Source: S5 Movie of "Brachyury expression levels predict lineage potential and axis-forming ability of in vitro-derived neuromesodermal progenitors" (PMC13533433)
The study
The authors made a mouse embryonic stem cell line (STR-KI) with two knock-in reporters at the endogenous genes, and use it to follow Sox2 and Tbxt (Brachyury) expression in differentiating cells and in gastruloids, which are stem cell aggregates that model body axis elongation.

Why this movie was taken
It is the IWP-2 example (2.5 µM, blocks WNT signalling) in a set that also has DMSO controls and the Notch inhibitor LY411575. Gastruloids received a CHIR99021 (WNT agonist) pulse from 48 to 72 h after aggregation, and at 96 h were embedded in 10% Matrigel with the drug. Magenta is Sox2-mCherry (whole cell); green is Tbxt-H2B-GFP (nuclear); overlap looks white. Single panel, one gastruloid, fluorescence only. Imaged on an Opera Phenix Plus with a 20× objective every hour for 24 h after embedding; the file has 24 frames. No clock or scale bar is visible, and orientation is not labelled.

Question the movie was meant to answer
How do gastruloid shape and length, and the level and distribution of the two reporters, behave over time under WNT inhibition?

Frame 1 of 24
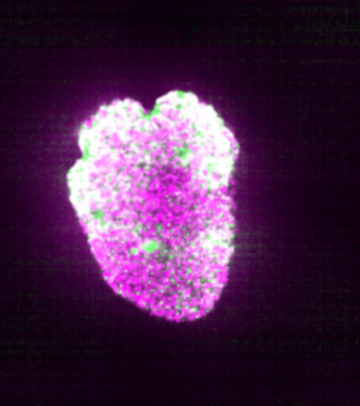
The gastruloid is a ball of mouse stem cell descendants that makes its own body axis. After the CHIR pulse, gastruloids normally gather Tbxt-expressing cells at one pole, which acts like a tailbud and drives elongation. There, neuromesodermal progenitors can co-express Sox2 and Tbxt: in embryos, WNT and Tbxt reinforce each other and favour mesoderm, while Sox2 supports neural fate. IWP-2 blocks Porcupine, the enzyme that lipidates WNT ligands for secretion, so the test is whether cells must keep making their own WNT to hold Tbxt, Sox2 and axis growth.

At about 96 h, with the drug barely begun, this gastruloid has already broken symmetry. It is moderately elongated, and both reporters are strong along the rim of its broad, lobed end, the likely posterior. Tbxt-dominant patches line the clefts between lobes. Sox2-mCherry dominates the core and much of the narrower end, where Tbxt-positive nuclei are scattered and another double-positive patch lies on one flank. Double signal probably includes true co-expressing progenitors, but stacked cells or saturation could mimic it. This is essentially the starting state built by earlier WNT activity. Because H2B-GFP is stable, its later loss would lag behind Tbxt shutdown.

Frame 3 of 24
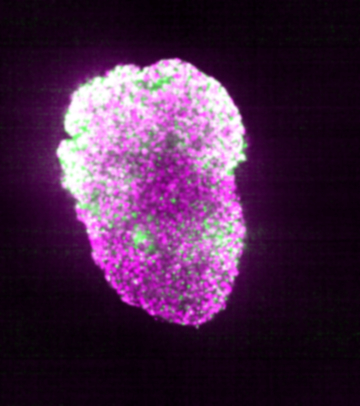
In its first two hours in IWP-2, the gastruloid keeps enlarging and its posterior domain persists. It is roughly 15% longer and somewhat wider, and internal landmarks have spread apart in proportion, so the lengthening looks distributed along the body rather than confined to the tailbud-like end. Cell division alone would probably not expand the outline this fast. Rearrangement, or settling in the soft Matrigel so that the imaged plane cuts a larger section, likely contributes. Flattening is less likely: in bright field of what looks like the same gastruloid, the core lets through about as much light as before.

The lobes of the broad end are merging: the cleft at its tip has become shallow, and a Tbxt-dominant patch now lies just beneath the smoother margin. A side cleft remains, and a notch now sharpens the boundary between the double-positive cap and the Sox2-dominant flank.

Double signal has weakened in the middle and flank patch but stays strong along the posterior rim. Already secreted WNT and persistent reporters could sustain this pattern, so it does not yet show whether the drug is working.

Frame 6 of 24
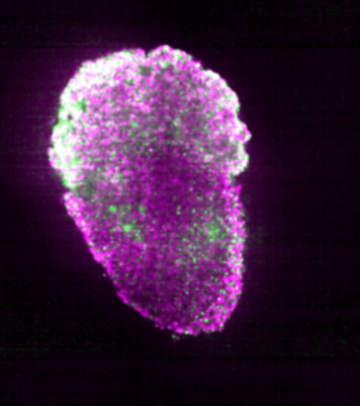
The gastruloid is still extending, but more slowly: it gains roughly 9% in length over these three hours, after about 15% in the previous two. Stretch is still spread along the body. In bright field the cap is slightly darker than before, which argues against simple flattening, and a rounded lobe now bulges out of the imaged plane beside the first notch, so growth in this plane is not all of the growth. The posterior cells are also sealing their surface. The deep side cleft closes stepwise, leaving a small dark pocket beside a Tbxt-dominant patch, as expected if neighbouring lobes adhere. A second notch forms on the opposite flank, so the cap is now set off from the narrower Sox2-rich body on both sides.

The double-positive domain is shrinking toward the rim. It stays strong along one side of the cap, while the tip and cap interior shift toward Sox2-mCherry and the Tbxt-dominant patch beneath the tip breaks up. The shift at the tip suggests relative Tbxt loss, since poor light penetration would mainly dim the core. It fits early WNT withdrawal, but cell movement or normal maturation could do the same. Scattered Tbxt-positive nuclei persist in the narrower half.

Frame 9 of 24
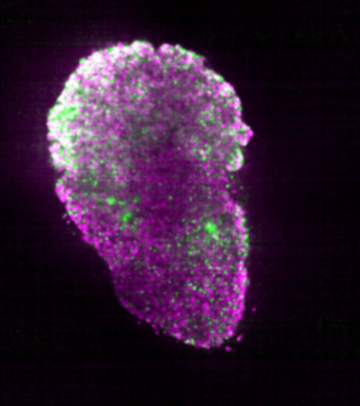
The gastruloid is still lengthening, by about another 7%, but the growth is now mostly in its narrower, Sox2-rich half. The Tbxt-positive clusters near mid-body keep roughly their distance from the cap's tip while moving farther from the opposite end, and the cap hardly enlarges. Both flanks curve inward, leaving a clearer waist. This suggests body tissue stretching or rearranging, more than a tailbud-like end adding tissue, although drift of the clusters could contribute.

The progenitor-like domain keeps contracting. Double signal fades from the cap interior and much of the rim, but holds along one flank, where the pocket has filled in and a Tbxt-dominant patch remains. Both reporters dim, so this is not a simple switch from Tbxt to Sox2; waning WNT support is plausible, as is normal maturation. In the narrower half, one diffuse Tbxt-positive group becomes a compact, bright cluster, probably by cells gathering or coming into focus. Small Sox2-positive bodies beside the margin may be shed cells.

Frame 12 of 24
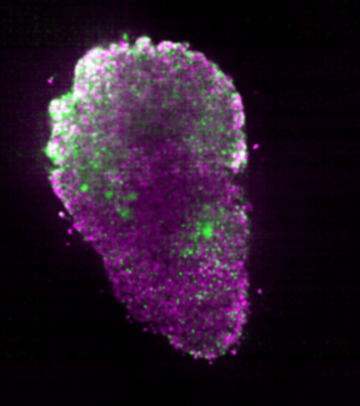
The posterior cells are remodelling their surface again: a dent in the previously smooth double-positive flank deepens hour by hour into a cleft, splitting that flank into two lobes, and the rim around the tip becomes beaded. Tbxt-dominant cells line the new cleft, as in the early clefts, so the sealing I described is not a one-way trend. Weaker adhesion as mesoderm-like cells separate from Sox2-rich neighbours could open it, but local contraction or pressure from the gel would also fit.

Lengthening slows to about 5%, still proportionally greater in the narrower half, while the cap's width barely changes. Double signal remains strong in the rim lobes, including a small one beside the opposite notch, as the cap interior keeps dimming. After about 11 h of drug, that could mean continuing expression or merely stable H2B-GFP.

Compact Tbxt-positive clusters persist near mid-body; one brightens as its neighbour dims, probably through movement in depth. A protruding Sox2-rich bud flattens, and a small body appears beside it, probably shed.

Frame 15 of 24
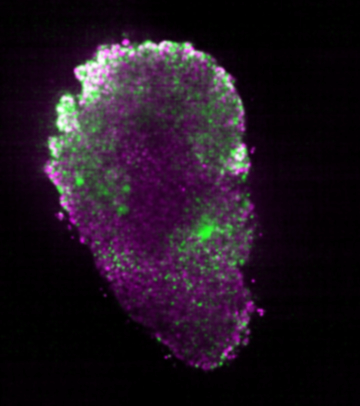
The gastruloid has almost stopped lengthening overall, gaining only about 2% in three hours. What remains is in the narrower half: its end moves about 6% farther from the bright mid-body Tbxt-positive cluster, while the distance from the cluster to the cap tip does not change. This strengthens the case that extension comes from remodelling body tissue and not from posterior addition, though drift of the cluster could contribute. In a DMSO example from the same study, a double-positive arm keeps growing over these hours, so the missing posterior growth fits WNT depletion, but one control does not prove it.

The double-positive cells are segregating from the cap. The flank cleft undercuts its lobe until that lobe is a narrow clump separated by a dark gap, with a second gap opening on its other side; it may still be attached out of plane. A small lobe beside the opposite notch rounds up. Weaker adhesion to the underlying tissue or differential sorting is likely.

The rim still holds both reporters as the core dims. The mid-body cluster brightens and spreads, so Tbxt reporter loss is not uniform; these Sox2-low cells could be a more mature mesodermal, perhaps notochord-like, population.

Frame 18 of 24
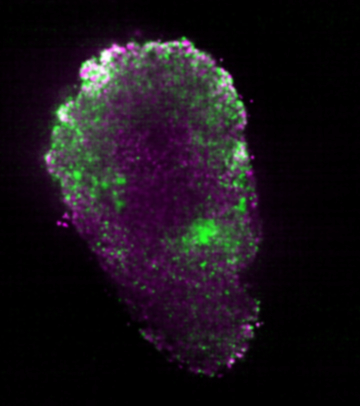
The partly separated double-positive cells are rejoining the flank in the imaged plane, so the segregation I described was at least partly reversible. The dark gaps around the clump close first, then the clump shrinks to a small bump and the lobe beside it flattens into the margin. Renewed adhesion and spreading are likely, but some cells may have left the focal plane: bright field still shows rounded bodies outside this flank. The neighbouring lobe keeps both reporters but becomes more compact.

Sox2-mCherry is fading through the narrower half and much of this flank, and the area bright for both reporters drops by about 40%, leaving Tbxt-positive nuclei more conspicuous. The mid-body cluster broadens and brightens, and another Tbxt-positive patch appears along the margin between it and the cap. Mesodermal maturation could lower Sox2 while Tbxt persists, but stable H2B-GFP, faster mCherry turnover or bleaching could give the same balance. Sox2 also fades from the body of a DMSO example, so this decline need not be a drug effect. After about 17 h in IWP-2, there is still no uniform Tbxt loss.

Lengthening has all but stopped, at about 1% or less. A notch deepens below the mid-body cluster, setting off the Sox2-dim end, probably through local tissue remodelling.

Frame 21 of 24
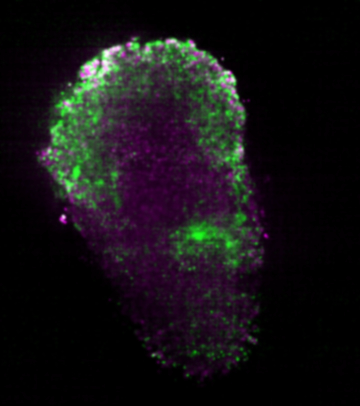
The posterior cap is becoming more Tbxt-dominant even after about 20 h in IWP-2, mainly because Sox2 keeps falling while Tbxt holds. Tbxt-positive nuclei brighten by roughly a tenth on the flank where the clump rejoined, but not on the other, and together with the tip they form a horseshoe around a dim Sox2-biased core. The small double-positive lobe beside the notch loses most of its Sox2 signal and settles into the margin. Stable H2B-GFP can persist without new Tbxt, so holding steady is weak evidence for continued expression. The small rise on one flank could be residual or WNT-independent input such as FGF, but also late GFP maturation, crowding or movement into focus. Because green light penetrates less well, the core may look too Tbxt-poor.

The double-positive cells keep smoothing their surface, flattening the remaining lobe toward the rim. The mid-body Tbxt-positive cluster spreads into an arched band reaching the nearby flank and dims slightly as it does so, probably by rearrangement, and the notch below it becomes shallower.

The main body no longer lengthens. Its narrower end loses more Sox2 signal and its edge frays into scattered cells, which in bright field send short processes into the gel; the end reaches a little farther only through this fringe. Cells are probably loosening and migrating outward, as mesenchymal cells do from gastruloids on matrix substrates (PMC13752376), although some may be dying.

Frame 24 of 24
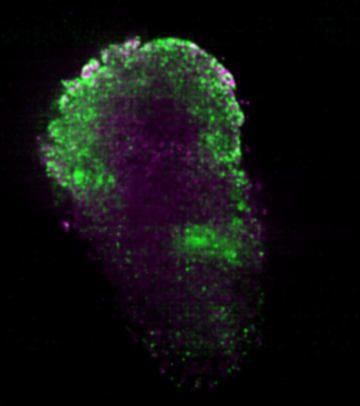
The double-positive cells are breaking into separate small clusters while the rest of the cap stays Tbxt-rich. The bright stretch on one flank splits into rounded clumps with a gap between them, so the smoothing I described did not last there; sorting by adhesion is likely, or some cells may be rounding up to shed. The area bright for both reporters halves. The tip becomes a smooth, Tbxt-dominant rim, and Tbxt on both cap flanks holds or rises by only a few percent, so continuing Tbxt production is possible but stable H2B-GFP could nearly account for it. The mid-body band dims and becomes more diffuse.

The narrower end loses still more Sox2 and is now a loose fringe of scattered, partly radial cells, with longer processes into the gel in bright field. The body itself does not lengthen. Over the movie, this gastruloid lengthens roughly 45%, mostly in the first half, while co-expression retreats to the rim. IWP-2 therefore did not abolish the Tbxt reporter or early elongation here within a day; earlier-secreted WNT, other signals, a stable reporter or incomplete block could explain that. A DMSO example roughly doubles its span and keeps a double-positive growing arm, but also loses Sox2 from its body, so the lost posterior outgrowth is a better candidate drug effect than the Sox2 decline.

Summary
A gastruloid is an aggregate of stem cell descendants that forms a body axis. Tbxt-expressing cells gather at one end, where WNT normally helps sustain neuromesodermal progenitors co-expressing Sox2 and Tbxt. IWP-2 blocks secretion of new WNT, but not WNT already released.

At 0 h, this gastruloid was already polarised, with strong double signal in its broad, lobed end. By 5 h it was about 25% longer, with stretch spread along the body, and its lobes had largely merged; bright field gave no sign of flattening and showed a further lobe growing out of the imaged plane. Between 5 and 11 h, lengthening slowed and became concentrated in the narrower, Sox2-rich half, while double signal retreated to the rim. A flank cleft opened by 11 h, partly isolated a clump by 14 h, and closed by 17 h. From 14 to 23 h the body stopped lengthening, Sox2-mCherry faded, and Tbxt-positive nuclei became conspicuous around the cap and in a mid-body band. The narrow end frayed into scattered cells that sent processes into the gel. Final length was roughly 45% above the start.

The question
Partly answered. The gastruloid lengthened about 40% by frame 12 and 45% by frame 18, then stopped, keeping a broad cap and a tapered body. Sox2 signal fell almost everywhere, leaving a dim core and small rim clusters (frames 1, 12, 24). Tbxt signal first dimmed and retreated to the rim; it then held in the cap, rising about a tenth on one flank, while the mid-body cluster brightened until frame 18 and faded slightly as it spread. The area bright for both reporters fell by about 90% without uniform Tbxt loss.

A DMSO example roughly doubled its span, grew a double-positive arm and lost only about 40% of its double-bright area, although Sox2 faded from its body too. Reduced posterior outgrowth is therefore the likeliest drug effect; the Sox2 decline is not specific to IWP-2. Double signal also nearly vanished in the LY411575 example, so its loss is not unique to WNT block. These are single examples with possibly different display scaling. Early saturation, bleaching, stable H2B-GFP and a cap whose bright-field transmission halves limit readings of level, especially in the core. IWP-2 given before the CHIR pulse suppresses T/Bra reporter expression much more strongly (PMC5702072), so timing probably matters.

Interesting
1. A mid-body, Sox2-low cluster brightened for Tbxt (frames 12–18), then spread into a band and dimmed slightly (frames 18–24). It could be notochord-like or endoderm-associated; in mouse, notochord Tbxt has its own enhancer, separate from the WNT-responsive streak promoter (PMC8722351), and gastruloid endoderm islands lie among Tbxt-positive cells (PMC9033300). Bright Tbxt clusters also occur in the DMSO and LY411575 examples, so they are not drug-specific. Identity is a guess. Stain for Foxa2, Noto and Sox17, and measure nascent Tbxt RNA.

2. Double-positive cells formed clefts and clumps, then rejoined the surface in this plane (frames 12–18), before forming new clusters by frame 24. Changing adhesion during mesoderm formation could explain this. I am confident of the remodelling, less so of the cause. Image E- and N-cadherin and myosin in 3D, and perturb contractility.

3. From about frame 6 to 15, extension was greater in the narrower half than in the cap, and that end later frayed into the gel. Body tissue may elongate by cell rearrangement without much posterior addition, and its edge cells may become migratory. Confidence is moderate, because the landmark clusters can drift. Track sparsely labelled cells in 3D alongside DMSO controls, and inhibit planar polarity or ROCK.

